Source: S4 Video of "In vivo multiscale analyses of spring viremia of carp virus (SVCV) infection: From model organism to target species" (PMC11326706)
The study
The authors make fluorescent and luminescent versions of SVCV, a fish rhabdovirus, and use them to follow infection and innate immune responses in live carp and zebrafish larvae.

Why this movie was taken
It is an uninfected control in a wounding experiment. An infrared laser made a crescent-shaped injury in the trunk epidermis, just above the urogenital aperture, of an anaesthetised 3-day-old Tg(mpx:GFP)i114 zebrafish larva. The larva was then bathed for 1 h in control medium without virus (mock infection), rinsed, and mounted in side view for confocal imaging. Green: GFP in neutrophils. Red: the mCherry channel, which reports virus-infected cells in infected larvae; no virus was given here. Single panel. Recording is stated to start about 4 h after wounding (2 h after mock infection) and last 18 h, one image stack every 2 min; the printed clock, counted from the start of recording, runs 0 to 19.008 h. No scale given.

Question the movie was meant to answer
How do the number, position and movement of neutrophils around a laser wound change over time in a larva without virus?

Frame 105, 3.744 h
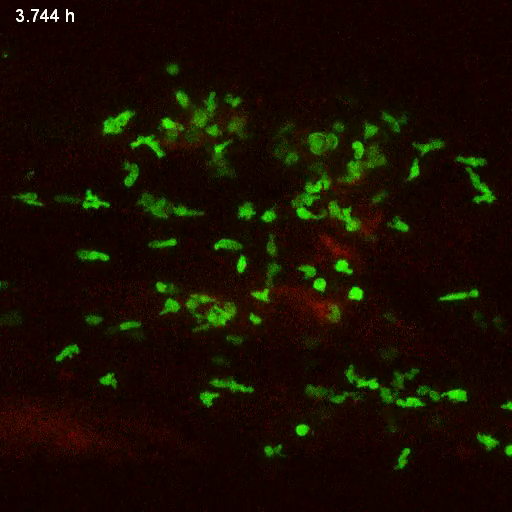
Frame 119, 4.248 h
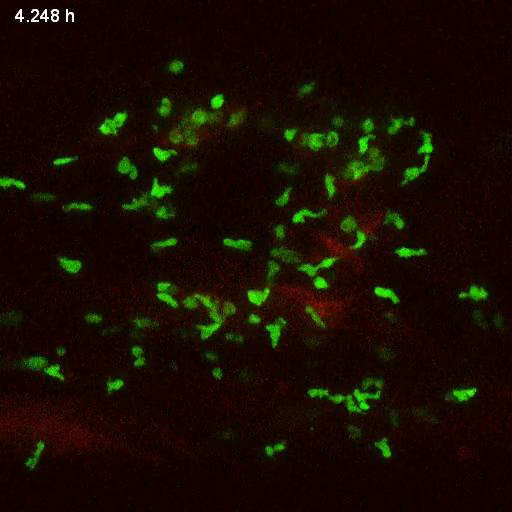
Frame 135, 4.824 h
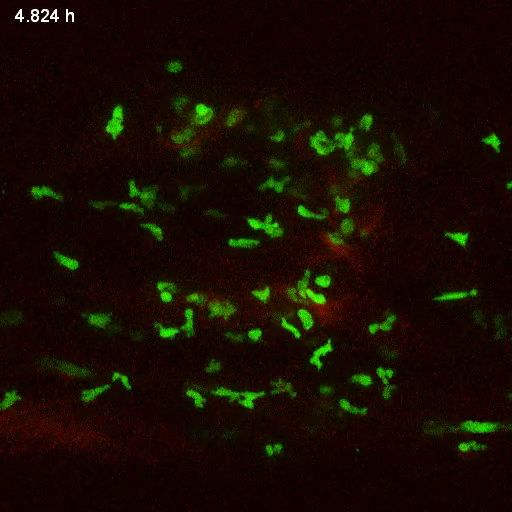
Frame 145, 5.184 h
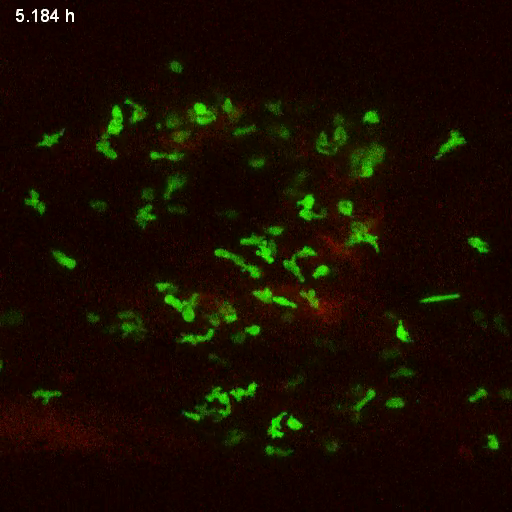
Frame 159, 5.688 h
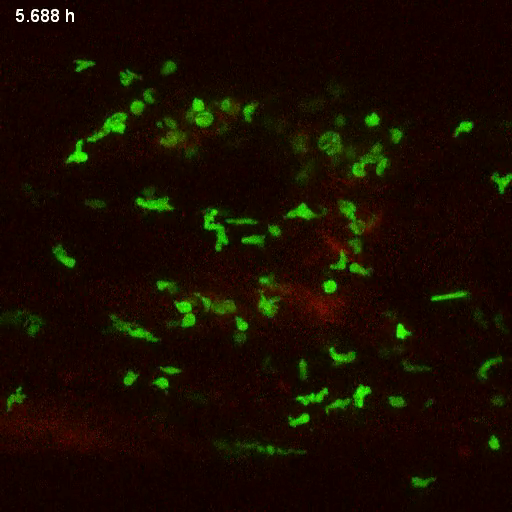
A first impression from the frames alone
An mCherry-channel spot appears, without virus, almost where a GFP-positive neutrophil had been parked for hours. Seen: a small round GFP-positive cell lies almost alone above the dorsal mass in sampled frames from about 3.74 to 9.2 h. From about 11.9 to 18.4 h a compact mCherry-channel spot lies at nearly the same place with little GFP. It is not evident there early and is missing at 19.008 h. Inference: the neutrophil may have died or been engulfed, with GFP quenched in acidic lysosomes while autofluorescent remains build up. A maturing pigment cell or a depth shift could coincide by chance. If this is cell conversion, injury alone can make a cell-sized signal that could be mistaken for infection in the virus-treated larvae.

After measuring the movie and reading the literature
Red spot grows beside a vanished neutrophil
In one wounded fish larva given no virus, a neutrophil that had stayed put for over six hours vanished between two images, and about an hour later a red-channel spot grew about one cell-width away, but nothing shows that one became the other, and the second uninfected larva grew smaller red spots with no parked neutrophil.

What cannot be tested comes first: with a two-channel projection, no depth, no macrophage marker, no death dye and no unwounded larva, this movie cannot show that a neutrophil became, or fed, the red spot. There is one event in one larva.

Both objects are real. The neutrophil settles above the dorsal arm of the burn at about 3.2 h and stays, with shifts of several pixels, until frame 268 at 9.61 h. It then loses 96% of its local green signal in one frame step, without dimming, fragments or a displaced neighbour. That looks like lysis, detachment or exit from the imaged volume; the file cannot say which.

The red spot stays near zero until about frame 293, then rises over six to seven hours to about 45 grey levels, with a cell-sized outline and almost no green. It disappears over frames 526-530 while the burn and another red spot are unchanged.

The proposed link is weak. The cell's last outline and the red outline overlap by two pixels, and drift explains only about two pixels of the ten to twelve between centres. About an hour separates the events. But three findings go the other way. At its earlier station the cell partly covered the later red site. A faint green body briefly sat there in frame 277. And this is S4's only strong new red-only spot.

In S5, the other uninfected larva, two of four traced candidates are compact new red-only spots with no parked neutrophil; one other is a creeping red object and one is green-associated. The stronger S5 spot moves late, lasts only about two and a half hours, and a neutrophil had passed over it earlier, so the match is imperfect. Following long-occupied sites that lost green, red rises clearly in one of four mock cases; three rises in virus-treated S7 are confounded by wound glow or infection, and two were not viewed.

My reading, at about 0.58, is a neighbouring autofluorescent object beside an abruptly lost neutrophil. Its identity is open: its colour ratio resembles a static red spot at least as well as the burn, which keeps a pigment cell possible.

The paper plots only GFP for these movies, and Fig 12 and S12 show mock mCherry panels as black. Rounded wound neutrophils that suddenly release their contents are known in mpx:GFP larvae. What remains is a small caution from two of two mock larvae: one weak red spot beside a laser wound is not by itself evidence of infection.

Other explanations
1) Neutrophil dies, is engulfed, and a phagocyte becomes autofluorescent (first reader). FOR: proximity, order, earlier partial overlap, faint visitor at the red site in frame 277. AGAINST: one-step GFP loss without dimming or retained GFP; about 1 h gap; last footprints overlap by 2 px; static red for 8 h is unlike a roaming phagocyte (inference). Untestable here. About 0.14.
2) Pigment cell maturing on the dorsal stripe. FOR: pigmented dorsal edge in Fig 12 and S12; static red spots without GFP exist from frame 1, and one has R:G 27:4, nearly that of this spot (51:7) and closer than burn (53:10, 35:7). AGAINST: that spot does not ramp from zero; this one disappears in about 8 min. About 0.12.
3) Slow z-drift of a fixed autofluorescent object into and out of the stack. FOR: projection; late tissue shift of several px; yolk also dims in the last frames. AGAINST: burn and another spot stay steady. About 0.10.
4) Debris or a microbe attached to the surface, later detached. Fits growth and sudden loss; no direct evidence. About 0.05.
5) Noise or GFP bleed-through. Excluded for the late spot (about 25 times trace noise, green near background); likely for the 2-3 level red over the GFP cell earlier. About 0.01.

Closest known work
PMC8298094 (opened by keyword; pioneer neutrophils): nearest. Same: rounded, non-motile mpx:GFP neutrophil at a larval wound, sudden release of contents and loss of green fluorescence from a released balloon. Differs: swarm centres, visible balloons and fragments, dyes; no later red autofluorescent spot in the passages read. 
PMC5105078 (opened by keyword): neutrophil apoptosis and clearance in wounded zebrafish; no autofluorescent remnant in the passages read. 
Abstract only, not opened: PMC9619110 (autofluorescence marks phagocytic skin macrophages in mouse and human), PMC8871371 (metabolic autofluorescence of macrophages at zebrafish wounds), PMC3413999 (neutrophils leave wounds or die in situ).
Left as new: only the one-event sequence of abrupt GFP loss followed by a transient adjoining red spot, whose causal link is untested.

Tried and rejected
Slow GFP quenching: rejected, one-frame loss. Crawling away in plane: no displaced cell in frames 268-272. Red onset at GFP loss: linear fit gives 9.62 h, but measured red stays about 0 to frame 292 and the delayed fit is better. Drift as cause of the offset: about 2 px. R:G as an identifier of burn-type material: not discriminating.
Other abrupt losses: the loose search mainly caught motile cells; the stricter one recovered the target. Among mock candidates occupied for at least 115 frames, red rises clearly in 1 of 4 (S4's target); S5 (98,150) goes 5.1, 4.1, 9.9, a weak late rise, and the other two do not rise. In virus-treated S7, red rises after three losses: (372,138) 9.3 to 31.5, (296,104) 13.3 to 27.5, (274,358) 31.3 to 44.0. Only the first was viewed: diffuse wound glow beside large green spheres, not a compact spot. The other two are unviewed, so they could favour the rival. The 12-px occupancy test is contaminated in crowded regions; no rate is claimed. All 40 calls are used, so nothing further could be run.

